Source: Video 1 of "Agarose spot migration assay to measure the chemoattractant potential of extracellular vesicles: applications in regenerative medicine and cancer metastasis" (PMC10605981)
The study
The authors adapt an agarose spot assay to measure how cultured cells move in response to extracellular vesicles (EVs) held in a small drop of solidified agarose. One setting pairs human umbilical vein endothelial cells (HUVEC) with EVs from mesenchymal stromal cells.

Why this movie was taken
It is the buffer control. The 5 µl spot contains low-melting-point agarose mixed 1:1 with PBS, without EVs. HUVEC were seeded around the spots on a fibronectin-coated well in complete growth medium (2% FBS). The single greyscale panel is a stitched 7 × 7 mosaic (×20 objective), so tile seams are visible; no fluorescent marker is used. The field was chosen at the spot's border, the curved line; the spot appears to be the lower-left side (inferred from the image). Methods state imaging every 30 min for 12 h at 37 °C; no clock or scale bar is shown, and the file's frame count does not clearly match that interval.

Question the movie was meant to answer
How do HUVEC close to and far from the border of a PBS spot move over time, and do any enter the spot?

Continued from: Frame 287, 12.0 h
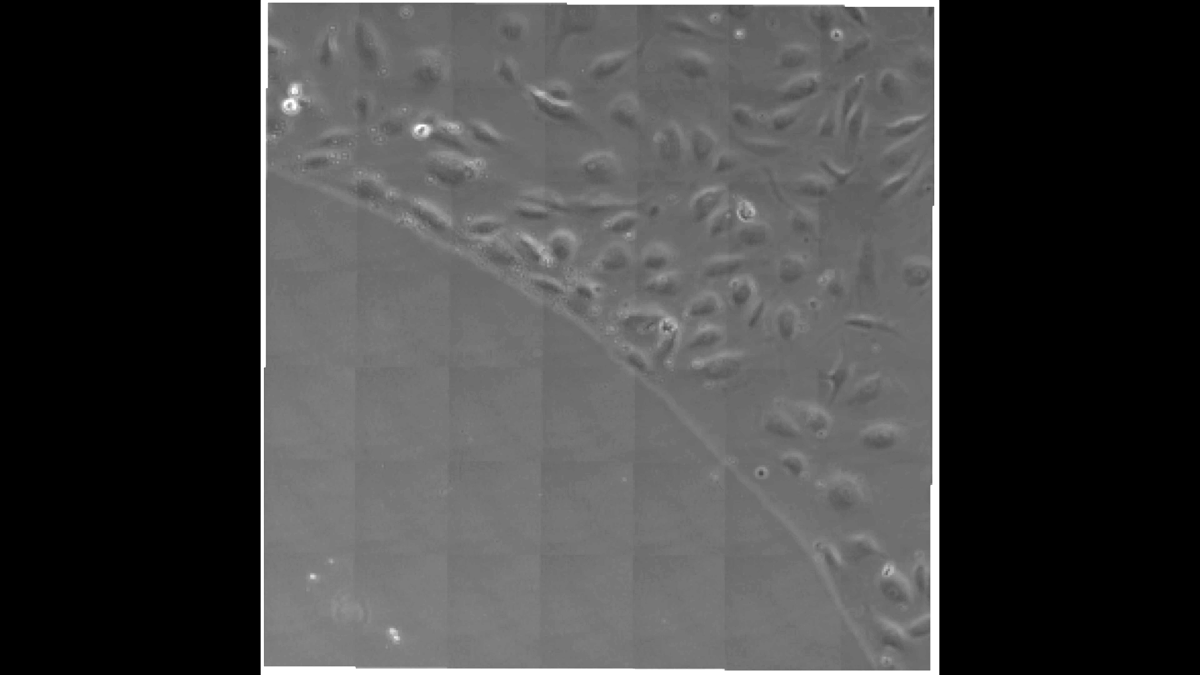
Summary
Endothelial cells on fibronectin extend lamellipodia, contract and release their rears; such cycles usually rely on Rac-driven actin assembly and Rho-driven actomyosin. With only PBS in the gel, polarity changed often and shared no direction. At 0.0 h, cells were spread below confluence, several of them stretched along the gel. Divisions followed, near the edge and far from it: cells rounded up, some showing a probable metaphase plate, and small daughters respread about one acquisition step later. About twenty probable divisions fell between 0.9 and roughly 10 h, with a small burst near 8.2 h and none clear afterwards. Meanwhile tails formed, recoiled or were left behind, and groups aligned then dispersed. One cell carried a ring of droplets around its nucleus at 2.1 h and was smooth by 7.3 h, probably a transient vacuolation. From about 2.8 h, cells left part of the lower border, and wanderers refilled it only partly at 10.4–11.6 h. Cells reaching the gel slid or lengthened along it, probably through contact guidance. At 12.0 h, cells were still repolarising and the spot contained no spread cells.

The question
Cells far from the border wander and change direction without visible net drift toward the spot. Cells close to it crawl along the edge, leave it and sometimes return, but none is seen to enter. The entry question is answered clearly for this field: the spot side lacks spread cells in every one of the 40 distinct images, and the approach at 10.4 h ends in flattening against the gel. Nor do cells pile up at the edge: their cover in a narrow strip along the whole border falls from about 80% to about 50%, although larger skirts and sharper focus inflate the first value. The movement question is answered only partly, because sparse sampling, crowding and division prevent reliable tracking. Labelled times cannot give speeds: 40 images every 30 min would last about 20 h, not 12 h. The two companion recordings with EV-loaded spots do show cells spreading beyond the edge. A lack of attractant is therefore likelier here than an impassable gel, but with one field per condition a different gel seal is not excluded.

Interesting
1. Part of the lower border stays sparsely occupied from about 2.8 h: cell cover beside the affected stretch falls from about 80% to 35–40%, while the upper border stays near 80%. Local fibronectin, gel-edge shape or chance could explain this. I am confident of the pattern, not the cause. Imaging labelled fibronectin and tracking nuclei around whole spots would test it.

2. Cells turn parallel to the gel at several times, including 7.3 and 11.6 h. The edge may guide adhesions and actin, or cells may avoid bridging a surface they cannot grip, as on fibronectin stripes (PMC7357833); either could raise border counts without chemotaxis. I am fairly confident of the alignment, less of its mechanism; crowding may contribute. Live actin and paxillin reporters, with inert edges of different shape or stiffness, would help.

3. A refractile sphere in mid-field persists undivided, apparently shifting with its neighbours, while a granular mass moves along the border. Living cells may be carrying or engulfing dying cells or debris; endothelial cells can act as non-professional phagocytes (PMC5712531). This is tentative, since identity across steps is inferred. Annexin V, a viability dye and a pH-sensitive engulfment probe would test it.

